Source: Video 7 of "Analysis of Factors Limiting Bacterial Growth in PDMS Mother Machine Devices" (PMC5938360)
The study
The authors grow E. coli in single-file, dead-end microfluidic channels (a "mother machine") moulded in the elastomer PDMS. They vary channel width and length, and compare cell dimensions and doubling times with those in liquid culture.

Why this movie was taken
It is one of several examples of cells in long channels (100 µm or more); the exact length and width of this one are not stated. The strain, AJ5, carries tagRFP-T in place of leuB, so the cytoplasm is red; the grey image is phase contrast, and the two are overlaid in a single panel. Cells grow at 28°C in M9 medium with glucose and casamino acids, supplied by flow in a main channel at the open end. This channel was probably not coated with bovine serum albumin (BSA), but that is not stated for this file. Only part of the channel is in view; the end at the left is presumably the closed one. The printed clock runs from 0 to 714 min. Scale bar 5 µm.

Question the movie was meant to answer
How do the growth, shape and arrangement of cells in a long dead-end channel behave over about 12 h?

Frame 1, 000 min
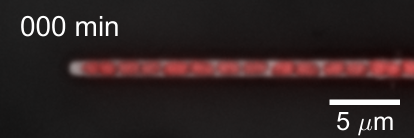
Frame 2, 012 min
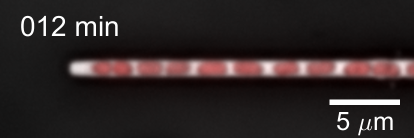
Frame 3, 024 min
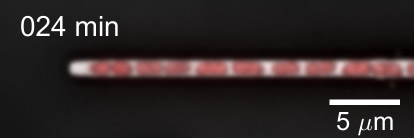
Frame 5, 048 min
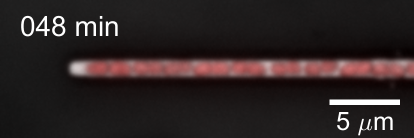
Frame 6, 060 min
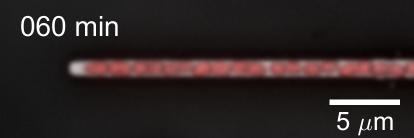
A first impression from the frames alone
Packed file slips outward and opens many separate gaps at once. Seen: between 0 and 12 min the file moves outward by an amount that grows with distance from the closed end, leaving bright gaps between many cells while cell bodies lengthen only slightly. Established mechanics: cells that only push on one another cannot pull apart, and a simple elastic rebound should leave them touching. Inference: besides pressure release, something must separate cells individually, such as drag from medium flowing past them, suction from a main-channel flow pulse, or elastic wall recoil combined with friction that stops each cell at a different place. Medium must also have leaked inward past the cells quickly to fill the gaps, so this event may mix medium far deeper than diffusion does. That would make jam-and-release a possible feeding mechanism for deep cells.

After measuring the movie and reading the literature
Jammed bacteria spread apart when pressure releases
In some long dead-end channels, when a jammed row of bacteria suddenly comes free it stretches like an accordion: fluid gaps open between most neighbours and the innermost cell moves off the closed end, which cells pushing on one another cannot explain alone.

E. coli growing in a long, sticky dead-end channel jam against one another and swell its elastic walls. The first reader noticed that when the file comes free, cells do not stay in contact as they slide; they separate. That is correct. Between 0 and 12 min each cell can be followed by its brightness (r=0.97 for the right match). Boundaries moved out by 0.6 to 5.8 µm in proportion to distance from the closed end. The file became 31% longer, its cells 4-15%. All nine matched junctions opened, and clear gaps rose from two to eight.

This is common but not universal. Of six releases in four channels, four are gap-rich (this movie, Video 4, Video 5 twice), one is weak and one, the first in Video 6, has almost no gaps. BSA-treated Video 8 loosens slowly.

The best clue is the mother cell, which has only fluid and wall behind it. Her inner pole moved outward clearly in four of six releases (0.7-1.7 µm), slightly in one (0.3 µm) and not in one; jammed frames never step more than 0.13 µm. No push from a neighbour can do that. So the reader is right that something besides contact pressure is needed, in the releases where this happens.

What supplies it is untested. Inflowing medium would drag cells the wrong way. Random frictional stopping fits this movie badly (0.06% of simulations are as linear), yet Video 5 has uneven gaps that it could explain. Different release times argue against a shared pulse only if the channels were filmed together, which is not known. I lean toward recoiling walls squeezing each cell toward the wider open side: Supplementary Figure 2 shows walls bulging around single cells, and pre-release widening ranks with mother displacement (Spearman 0.89-0.94). But that ranking was found after the fact in six non-independent events, and this movie, with little widening, is a poor fit. Towing by suction or sticky contacts is close behind.

Fluid probably entered, on a rough budget that assumes the unmeasured channel height; water through the PDMS is possible. Whether it feeds deep cells is untested: relief of compression, the authors' reading, could explain renewed growth.

The source paper already reports the release, and Figure 5 shows its gaps and labels the cells. It does not discuss the gaps, the extension or the mother's shift. The closest other paper opened, PMC4471898, treats compressed isolated cells. What is left is an undiscussed kinematic detail of moderate interest.

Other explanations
(1) Towing by fluid suction or sticky cell-cell contacts as the downstream plug leaves: explains the mother leaving the wall; untested; about 30%. (2) Main-channel pressure or flow pulse: printed release times differ in all six (0-12; 588-600; 180-204; 636-648; 96-120; 516-540 min). This argues against a device-wide pulse only if channels were filmed together, which is unknown; background flicker links only this movie and Video 4 (Spearman 0.45, p=0.0004; 1 of 6 pairs). Video 4 already has gaps at 0 min, so a disturbance at the start of imaging is not excluded. About 12%. (3) Drag from inflowing medium: wrong direction, because filling gaps in a dead end needs fluid to move inward past cells; about 3%. (4) Friction stopping cells at random: independent exponential gaps reach the main movie's r of 0.997 in 0.06% of 5000 simulations and never its low scatter. This tests one random model only. Video 5 goes the other way: gaps of 0.63-1.83 µm and r=0.982, within that model's range. So friction is disfavoured here, not in Video 5. (5) Brownian spreading then re-sticking: later gap centres move 0.2-0.6 px per frame (one step of 3 px rms in Video 4); about 10%. (6) Growth or elastic cell rebound alone: too small; about 5%. (7) Drift or display artefact: excluded for positions.

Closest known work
PMC5938360 (source; opened, with Figure 5 and Supplementary Figures 2 and 5): same event, gaps pictured; cell lengths, widths and volumes plotted, but gap opening, file extension and mother displacement are neither measured nor explained. That is all that remains as new. PMC4471898 (opened): E. coli compressed under PDMS; brief deformation is elastic, grown-in deformation recovers over 2-4 generations; no single file or gaps. PMC11809470 (not opened): yeast density under growth-induced pressure. PMC7576201 (not opened): E. coli width in straight and necked microchannels. Eight searches found no nearer case, in the openly licensed subset only.

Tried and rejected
My earlier claim that the mother moved outward in all six releases: rejected. The Video 6 first event came from a 2-3 px change in the detected end edge; the raw pole shift is about zero. Claim of equal gaps everywhere: holds in the main movie, less in Video 4 (0.49-1.06 µm), not in Video 5 (0.63-1.83 µm). Body ratio depends on threshold and is reported as a range. Video 5 matching rests on brightness (r=0.89) but not spacing (r=0.29), so its 71% is tentative. Wrong-cell matching, drift, growth and pure rebound rejected. Volume-conserving wall recoil alone looks too small, but height is unmeasured. Automatic gap counts are confounded by per-frame contrast scaling and fail in Video 6, which was judged by eye. Phase width is unreliable in strongly red frames. Simultaneous filming and flow pulses cannot be tested from these files.

